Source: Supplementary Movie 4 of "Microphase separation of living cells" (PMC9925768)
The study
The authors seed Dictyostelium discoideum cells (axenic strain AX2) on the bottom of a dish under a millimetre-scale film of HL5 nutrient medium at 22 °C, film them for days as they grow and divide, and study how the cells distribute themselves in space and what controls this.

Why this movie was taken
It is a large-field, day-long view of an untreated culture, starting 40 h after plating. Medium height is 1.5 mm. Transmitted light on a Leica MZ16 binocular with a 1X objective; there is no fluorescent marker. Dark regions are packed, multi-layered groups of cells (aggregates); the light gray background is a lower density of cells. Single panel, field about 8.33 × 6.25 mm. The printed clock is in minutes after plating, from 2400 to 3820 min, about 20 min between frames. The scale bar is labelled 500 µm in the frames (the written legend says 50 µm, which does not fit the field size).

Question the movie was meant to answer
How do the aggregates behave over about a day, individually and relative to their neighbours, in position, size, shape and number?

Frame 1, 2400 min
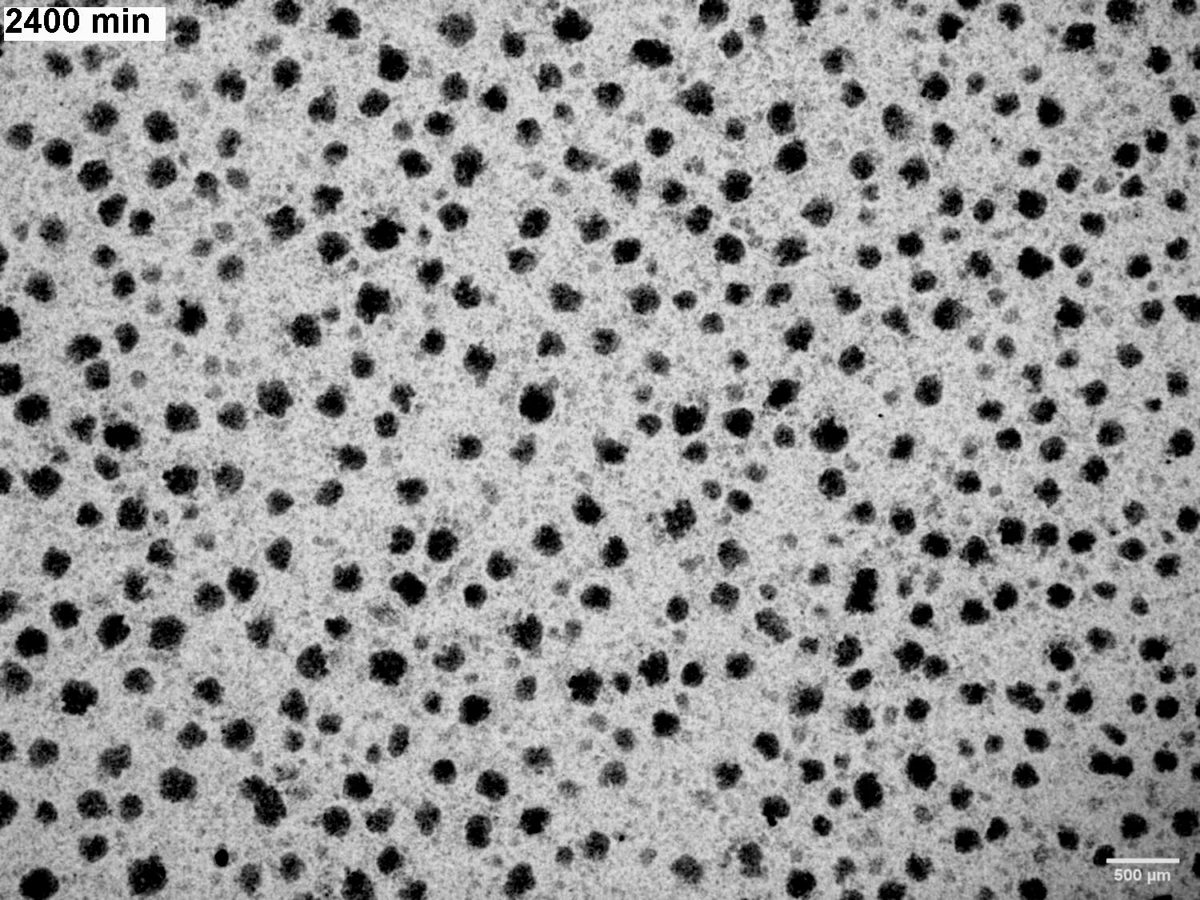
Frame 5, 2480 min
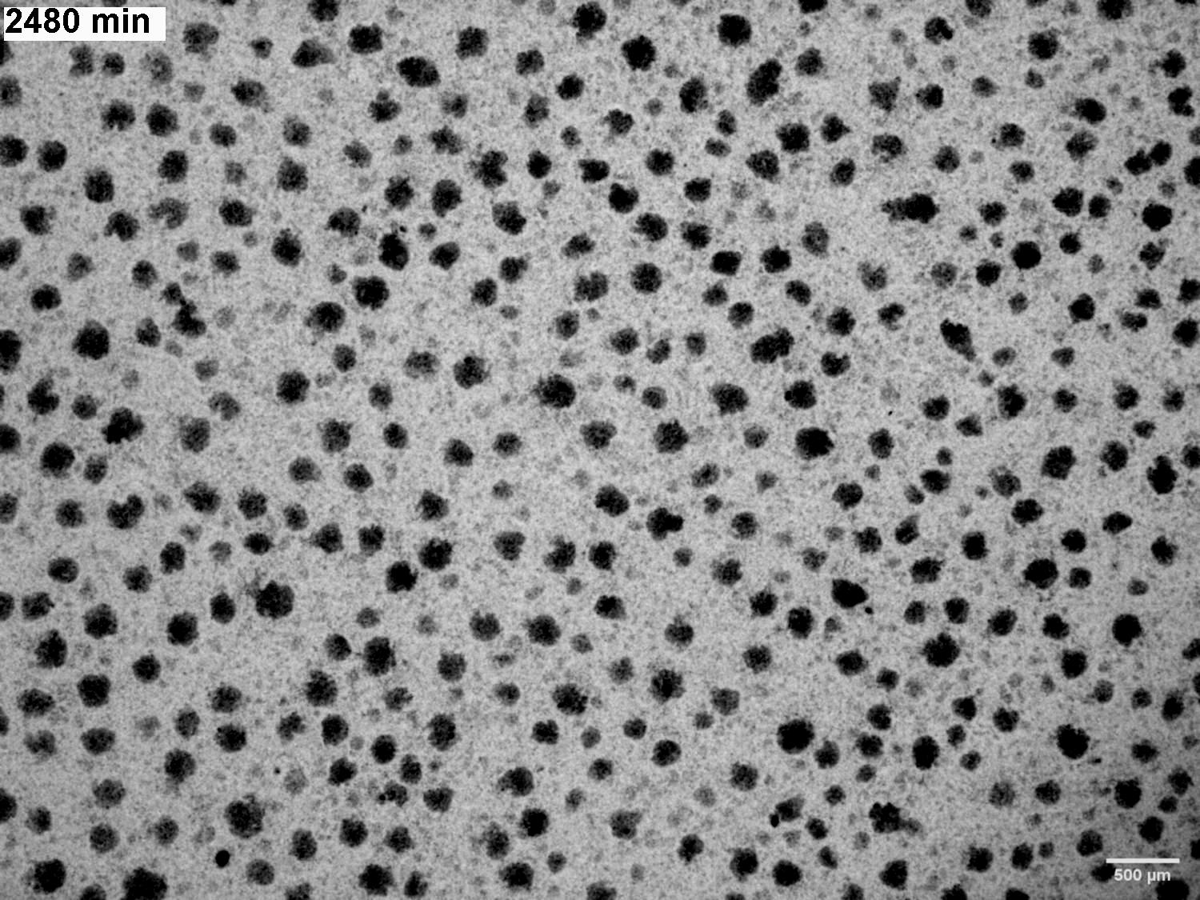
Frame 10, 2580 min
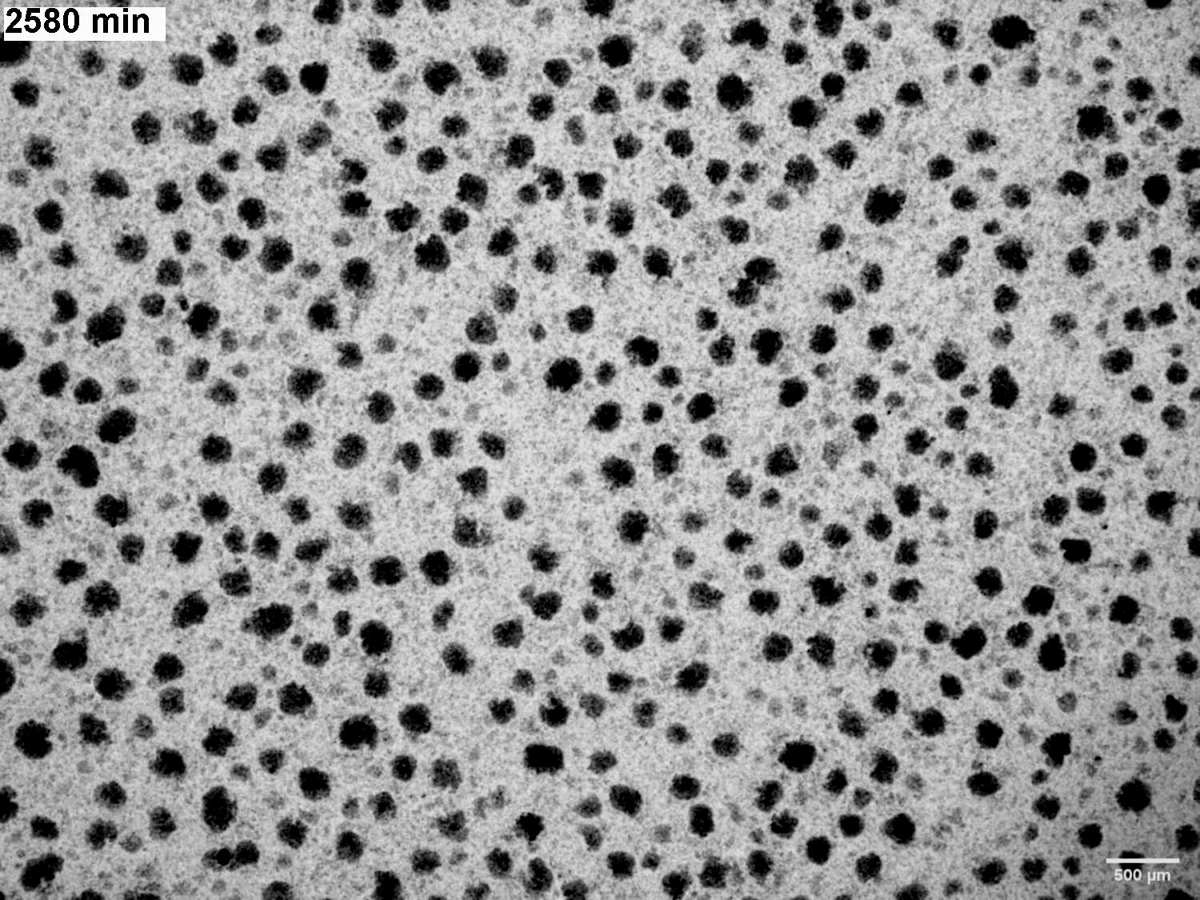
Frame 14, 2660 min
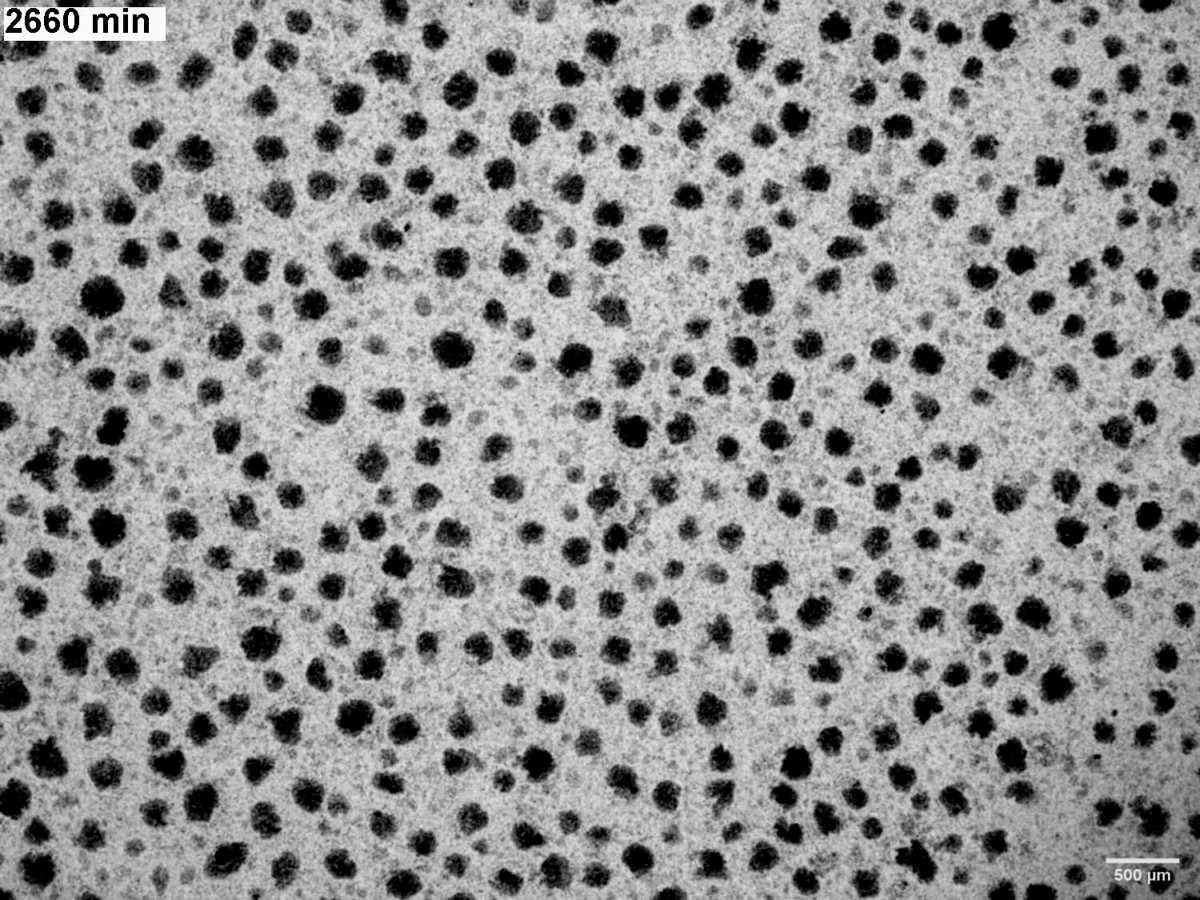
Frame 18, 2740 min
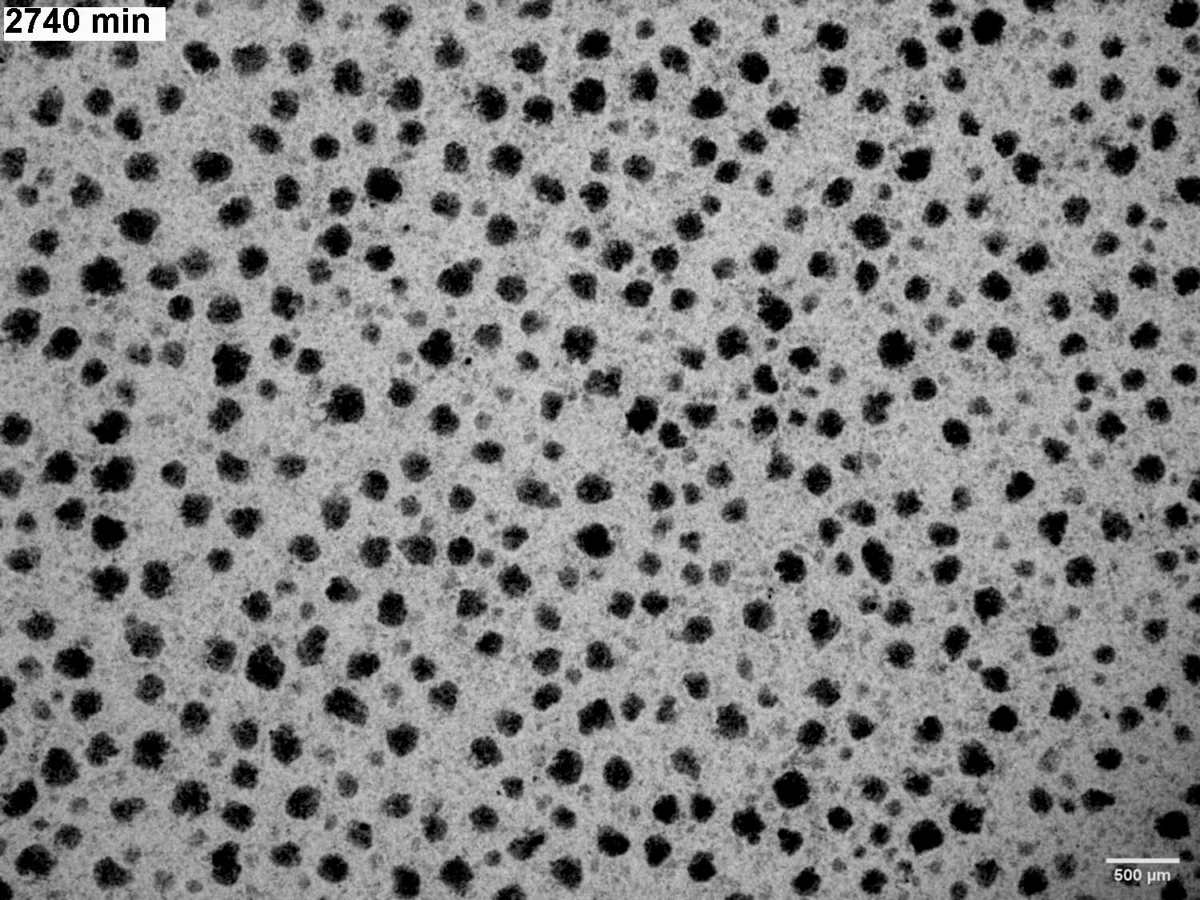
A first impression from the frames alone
Pale clusters enlarge too fast for cell division alone, so the carpet probably feeds them. The notes report about 160 unfused clusters growing from about 100 to over 165 µm, typically in 4 h. That is roughly a 2.7-fold rise in projected area, more in volume if they also thicken, as their darkening suggests. With doubling times of 8 to 12 h (established for axenic strains), division alone would give only about 1.3 to 1.4-fold in 4 h. Net recruitment from the carpet is therefore the likely main source. It would mean loose cells build new small groups while large groups are present, unlike ripening, where large bodies grow at the expense of small ones. Spreading of an existing cluster and a darkness threshold could exaggerate the growth.

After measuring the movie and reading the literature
Small amoeba clusters outgrow what division allows
In one day-long film, 172 of 180 small clumps of amoebae that could be followed for four hours grew by more than cell division alone should allow, so they probably gather cells from outside, although no arriving cell could be seen.

What is untested comes first: no arriving cell can be seen at this magnification, no movie blocks division or labels cells, and two indirect tests for feeding by the carpet were negative. There is no depleted ring around growing clusters, and clusters with more free space do not grow faster.

What is seen is clear. Between the dark aggregates, pale clusters keep appearing and enlarging. After removing steps that looked like fusion, splitting or edge contact, 117 tracks go from at most 100 to at least 165 um in a median 4 h; none goes the other way, while the reversed movie gives 117. Without choosing growers, 180 of 674 pale clusters could still be followed cleanly after 4 h: 172 had grown more than the 1.41-fold allowed by the authors' 8-h doubling, and 2 had shrunk. Most of the others had ended by merging into something bigger.

Part of the growth is a threshold effect. Half-maximum width gives 1.8-fold in area instead of 3.3-fold, though the centre also darkens about threefold. Darkness is scattering, not a count of cells.

Relative growth falls from 0.46 per hour at 80-100 um to 0.015 at 190-220 um; division at a common rate would give one value at all sizes. Only clusters below about 165 um outgrow division. Of the 117 growers, 97 appeared without a parent object and 9 budded. In 61 nothing vanished nearby, and they still grew 3.1-fold; in 56 something did, so fusion with tiny groups may contribute.

Movie 1 repeats the trend only partly: growth clearly beats division at 90-120 um, not at 60-90 or 120-165 um.

I conclude that cells join small clusters from outside (inferred, about 80%), probably from the carpet (about 60%), with shedding from large aggregates and tiny fusions as possible sources. The paper already says that aggregates grow by addition from the surroundings, and the same principle is stated for Neisseria microcolonies. What remains new is the growth rate against size in this system. A contrast with the authors' division-free simulation, where clusters of 50-80 um shrink on average, is suggestive only: one run, non-independent starts, survivors that grew, and a real culture still gaining dark area (11.9 to 18.4 mm2). Counting labelled arrivals and divisions would decide.

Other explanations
Division inside clusters alone: about 3%. It needs 1.5-2.3 h doubling; half-maximum area (1.8x) also exceeds 1.41x, though by much less. In Movie 1 division could account for the 60-90 and 120-165 um bins. Threshold or contrast change with constant cell number: about 10-15%. Supported by the 3.3x to 1.8x drop when half-maximum width is used; against it, width and core darkness rise together. Darkness is scattering, not a cell count, so it is not excluded. Fusion with tiny clusters as the main source: about 15%. 56 of 117 growers had a neighbour vanish close by, and objects under about 50 um are not detected; against, 61 of 117 grew 3.1x without. This is still recruitment, but of groups. Cells shed by large aggregates: about 20% as a substantial source. For it, aggregates above 260 um lose area between fusions (-1,943 um2/h) and growth is marginally higher near neighbours; against, post-fusion rounding explains area loss and their OD is saturated. Focus, drift or illumination: <2% (0-2 px drift between frames; local background normalisation; same in all thirds). Rivals overlap because sources can mix.

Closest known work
Nearest opened: PMC9925768 (source), which already states growth by addition from the surroundings; and PMC8132470 (opened, passages), which states that Neisseria microcolonies grow mostly by self-assembly with little from proliferation. PMC8481357 (opened, passages): Flavobacterium microcolonies form, move, merge and grow, no recruitment-against-division test. Abstract only: PMC10104779 (nucleation then coalescence of condensates), PMC13643503 (reverse Ostwald ripening, condensates), PMC8378850 (Dictyostelium aerotaxis). Two Dictyostelium searches returned no such measurement. Left as new: the per-cluster growth rate against size in these Dictyostelium clusters and its comparison with the division rate, in one movie with partial support from a second.

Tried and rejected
Came out against or null: depletion ring (none; carpet OD is a weak readout); growth against free space (no positive relation); half-maximum area (1.8x, well under 3.3x); Movie 1 bins at 60-90 and 120-165 um not above division; surviving simulated small clusters grew. Not run: labelled cells or a division block (not in these movies); eye check of merge-like steps; Movie 2. Controls: midpoint binning for regression to the mean (effect stays); unselected 4-h ratio (2.44x); reversed movie (117 down events found). The reversal shows only that the tracker treats both directions alike; the simulation shows that a similar overlap measurement can report shrinkage. EDTA movie unsuitable (clusters blur outward within minutes). First segmentation timed out, replaced. Median diameter of clusters above 100 um (194-240 um) is nearer the paper's h = 0.85 mm size than its h = 1.5 mm size; comparison with Supp. Fig. 1C was inconclusive.

